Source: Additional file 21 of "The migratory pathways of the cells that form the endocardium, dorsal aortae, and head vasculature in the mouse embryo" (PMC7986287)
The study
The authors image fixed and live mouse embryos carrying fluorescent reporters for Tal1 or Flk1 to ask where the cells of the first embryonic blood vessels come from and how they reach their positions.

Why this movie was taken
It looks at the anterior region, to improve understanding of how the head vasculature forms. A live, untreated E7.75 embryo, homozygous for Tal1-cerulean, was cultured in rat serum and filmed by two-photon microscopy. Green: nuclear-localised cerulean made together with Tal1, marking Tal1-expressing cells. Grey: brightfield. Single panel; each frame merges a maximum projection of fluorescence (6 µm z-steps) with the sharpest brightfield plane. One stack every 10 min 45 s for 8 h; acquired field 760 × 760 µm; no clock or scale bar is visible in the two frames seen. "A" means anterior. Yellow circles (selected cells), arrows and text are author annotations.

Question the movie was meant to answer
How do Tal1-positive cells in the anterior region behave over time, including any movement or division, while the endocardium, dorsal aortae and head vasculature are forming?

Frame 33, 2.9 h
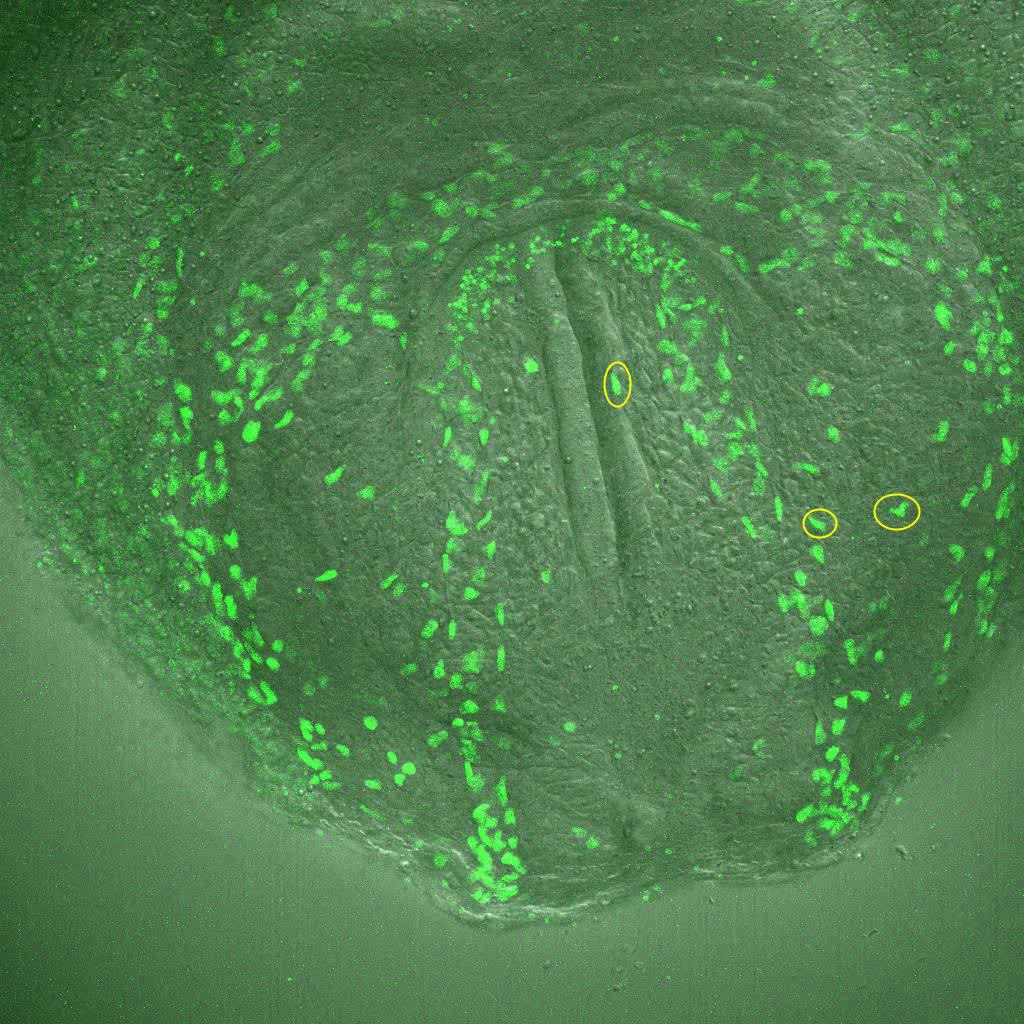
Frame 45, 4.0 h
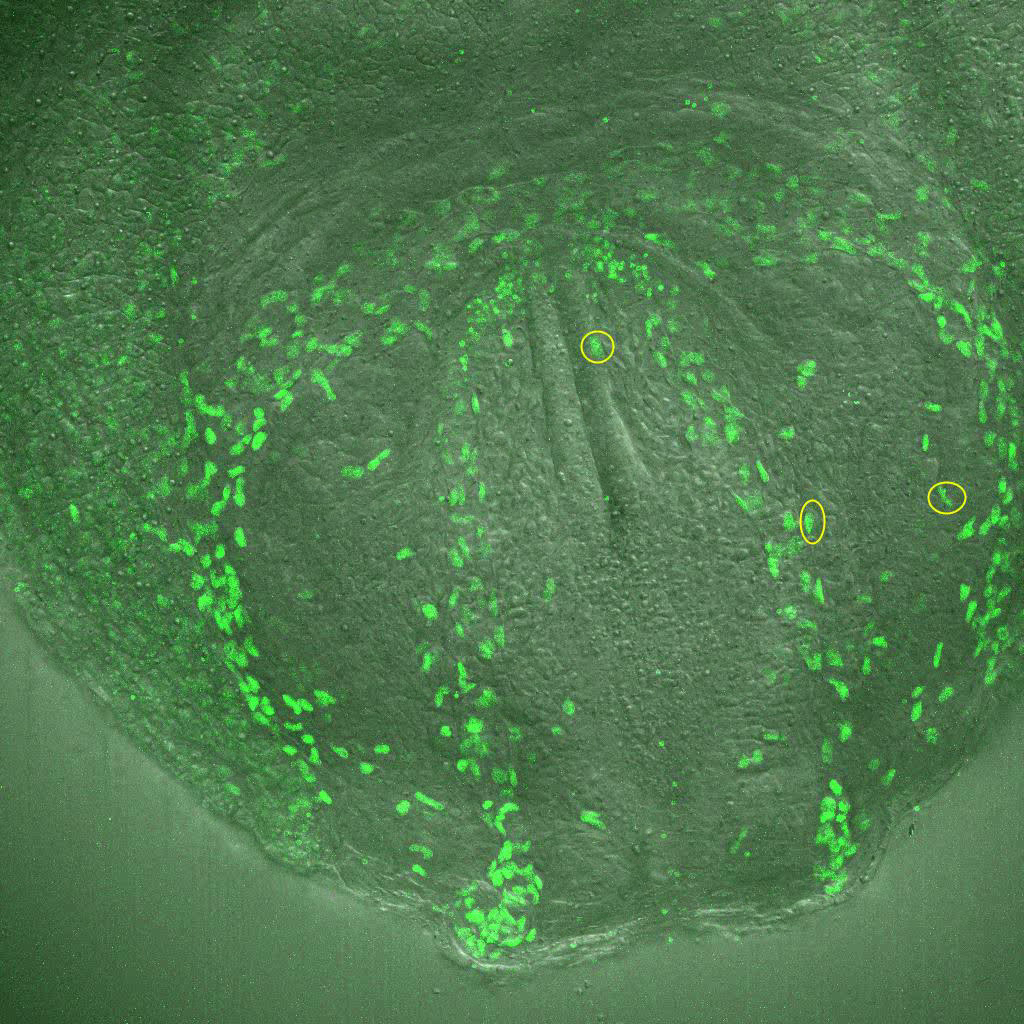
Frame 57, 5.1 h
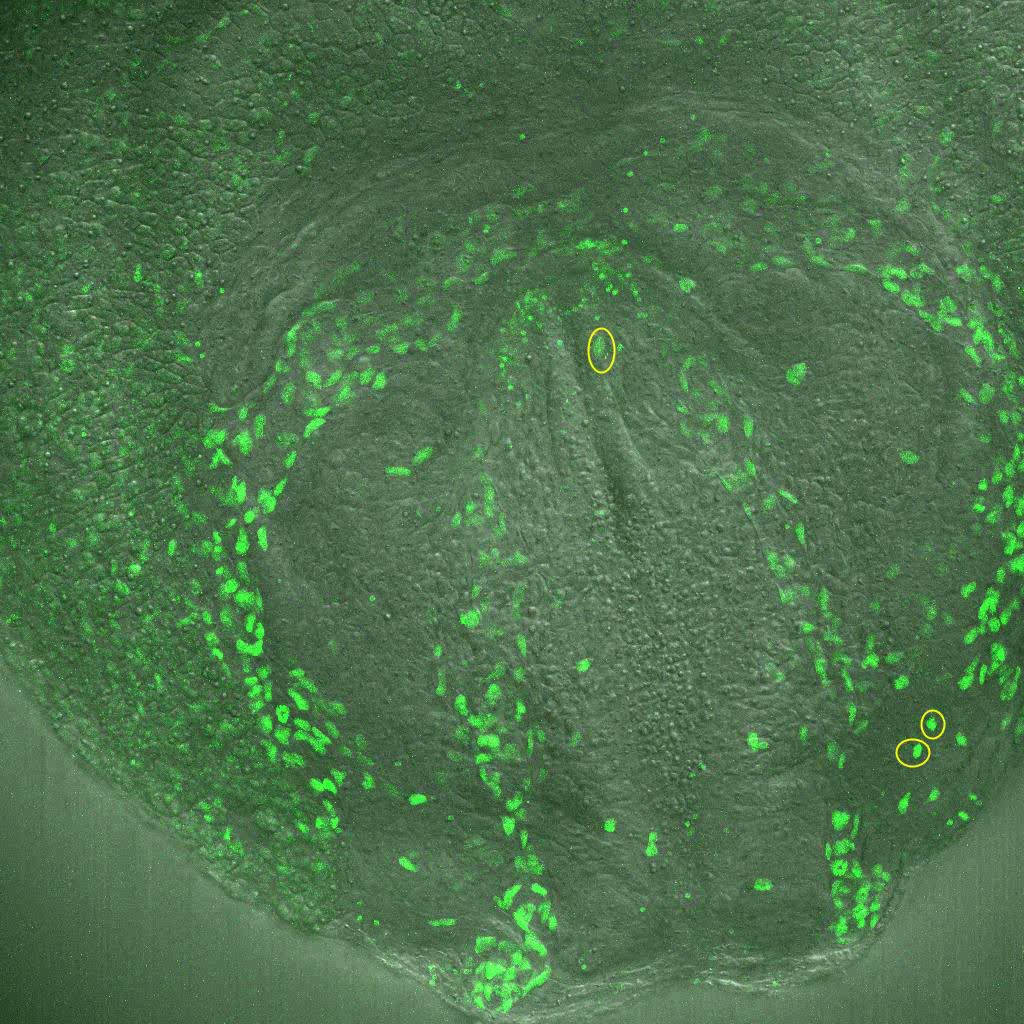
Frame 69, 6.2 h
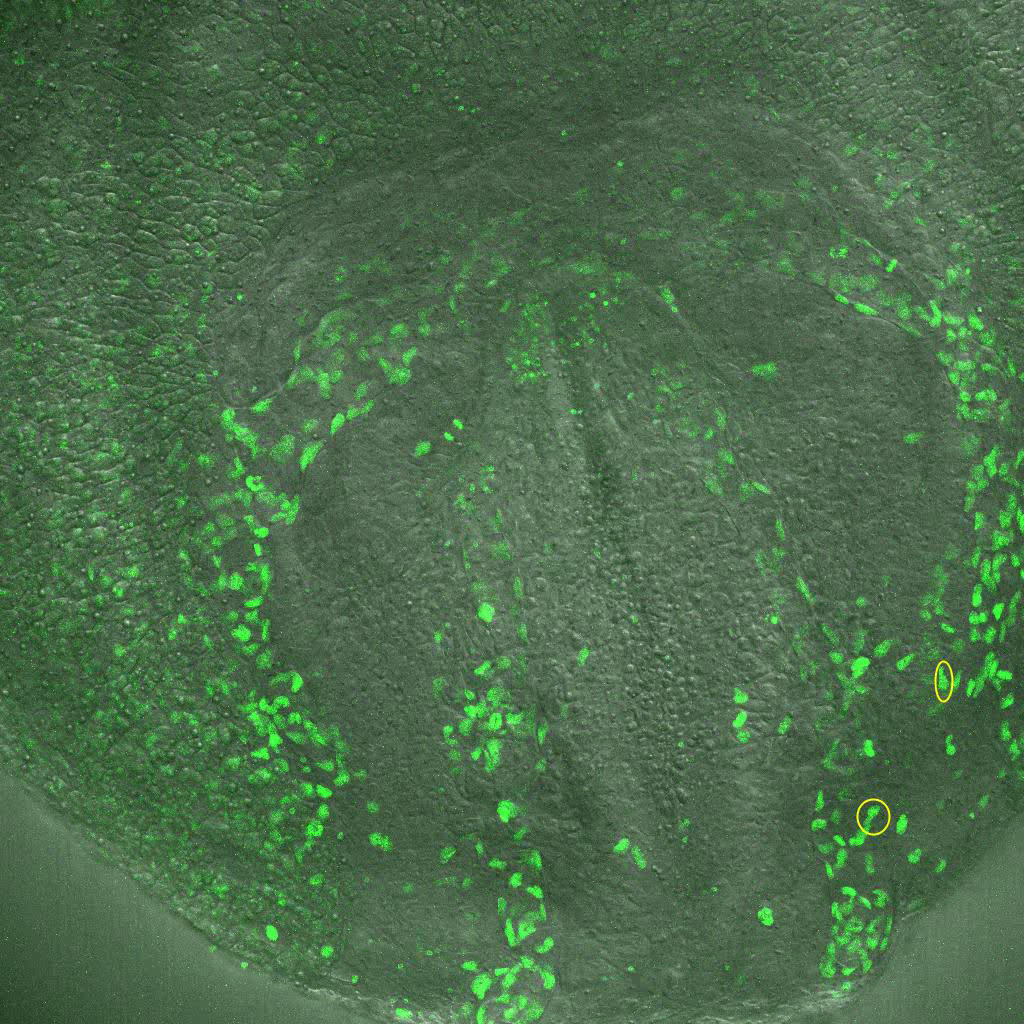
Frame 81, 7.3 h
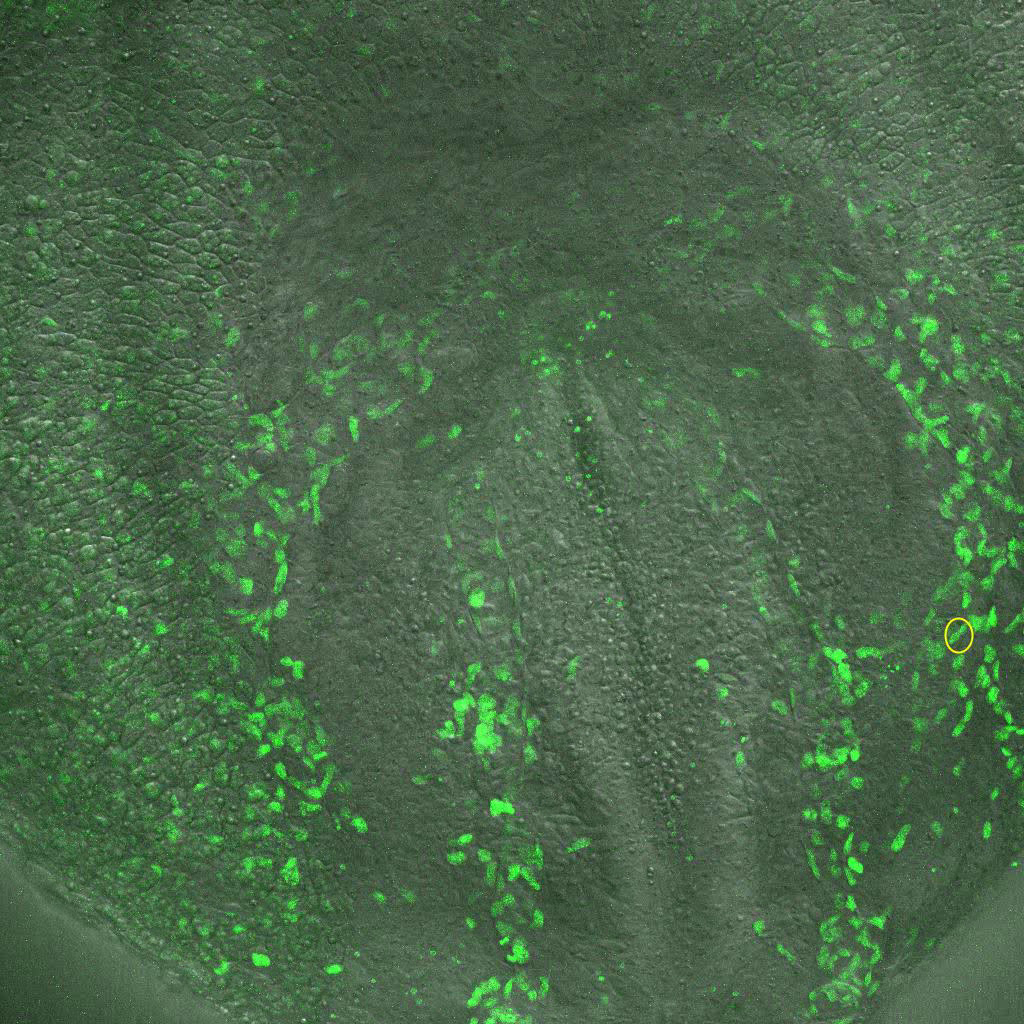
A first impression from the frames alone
Two isolated Tal1-positive cells meet, line up end to end and stay together for hours in an emptying territory. The close-ups show two separate nuclei approaching at about 2.7-3.2 h, touching by about 3.4 h, then lying in tandem from about 3.8 h. A closely spaced doublet persists to about 7.5 h while most surrounding labelled cells are gone. Earlier notes describe mitosis-like changes in such a pair but not how it formed. I infer it could be a minimal angioblast cord held by mutual adhesion, or the seed of a head-vessel branch. It also shows that not every cell in the gap is drawn to a band.

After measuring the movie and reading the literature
Stray vessel-forming cells meet and settle together
In one filmed mouse embryo, two wandering blood-vessel precursor cells came together and stayed close for over four hours, and three cells on the opposite side did likewise, but the film cannot show whether they stick to each other or begin a vessel.

What is missing comes first. The movie is a maximum projection with 6 µm z-steps and no membrane marker, so contact, adhesion and vessel fate cannot be tested, and my tests against chance did not exclude coincidence.

The reporter marks nuclei of Tal1-expressing vessel precursors. Between the forming dorsal aorta and the outer band lies a gap crossed by scattered cells. The paper says these cells leave to join one band or the other.

The pair is real. Two nuclei in the left gap, 38-43 µm apart around 1.8-2.3 h, close to 19 µm by 3.05 h, overlap in projection, then lie in tandem. From 3.9 to 7.5 h they stay 19-29 µm apart, and their relative motion drops from 8.2 to 2.7 µm per time point. Much of their later travel is shared with the tissue. A random walk with the earlier step size would keep them together in 24% of runs.

Both partners then appear to divide, at about 4.3 h and 6 h. The halves stay within 15 µm and re-merge in projection, while the two divisions circled by the authors part to 36 and 57 µm. The late doublet is thus probably four nuclei or two binucleate cells.

It has a counterpart. In the right gap two nuclei merge by about 2.9 h, a third joins by about 3.8 h, and the compact cluster lasts to the end. Its position mirrors the left pair only roughly.

Of nine gap cells present at 2.5 h, five ended in these two groups, three reached a band, and one apparently split, sending one product towards the outer band while the other stayed alone in the gap for hours. That lone cell matters: staying does not require a partner, so the groups could be cells that settle in the same place for other reasons. It agrees with the first reader that not every gap cell is drawn to a band within 8 h, and it weakens mutual adhesion as the cause. The gap's 'emptying' is modest and partly signal fading.

The paper does not describe or mark either group. The outcome is expected in kind: a fixed PECAM-1 atlas shows disconnected clusters in the cephalic mesenchyme at 5 somites that later join into the primary head vein and plexus, and live quail embryos show endothelial cells coalescing and dividing. What may be new is seeing two such groups assemble live in mouse, from one embryo. The next step is to reopen the z-stack for depth and nuclear number.

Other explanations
1. Chance proximity of cells that stop migrating in a region cells tend to remain in, without adhesion: about 0.35. For: one lone cell also stays; random-walk persistence 24%; static p up to 0.68; shared tissue motion. Against: a group in each gap, and a third cell joining the right one.
2. Different depths overlapping only in projection: about 0.15. For: overlap at f37-41 in a 2D projection; no z data. Against: they then stay 19-29 µm apart for 3.6 h rather than passing. The right cluster, more compact, is more exposed to this rival.
3. Sisters of one division within the movie: about 0.05. Against: A and B are tracked 38-43 µm apart before meeting.
4. For the split nuclei: normal mitosis with daughters kept close, failed division (binucleation), or nuclear deformation: unresolved without z. A ring then two compact bodies looks mitotic; re-merging within 2-4 time points is unusual.
5. Delayed cells that would still join a band after 8 h, as the paper describes: about 0.3, compatible with any of the above; movie ends too early.

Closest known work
PMC2478714 (opened), the nearest: fixed mouse PECAM-1 atlas; at 5 somites disconnected clusters lie in cephalic and lateral mesoderm, read as vasculogenesis; by 7 somites some have aggregated at the future primary head vein, by 11 somites a plexus. Same: endothelial-lineage clusters away from the main vessels. Left as new here: watching two such groups assemble live from separate Tal1+ cells, if they are the same structures, which is untested.
PMC2939056 (opened): live Tie1:H2B-YFP quail; cells move beyond tissue motion, coalesce, divide, travel in chains of 3-5. Differs: quail, trunk and aortae.
PMC3176223 (opened): model of isolated angioblasts coalescing; says temporally resolved in vivo data are lacking.
PMC7986287 (source, opened): same movie, pair not described.
PMC5405983 (abstract only): zebrafish cranial angioblast clusters form most head vessels.

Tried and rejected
'Meeting a partner makes a cell stay': dropped, because a lone cell also stayed. Spliced frames or focus jump: only duplicated frames and smooth fading. Exact mirror position: reflection of the left pair across a roughly placed groove line is (775,327) versus the right cluster (805,372), about 54 px (40 µm) off. Proof against chance: not obtained. Sisters of one division: rejected. The automated tracks in a check become ambiguous in dense areas and inside the cluster and were used with the image sheets; a first background-shift run crashed and was redone.

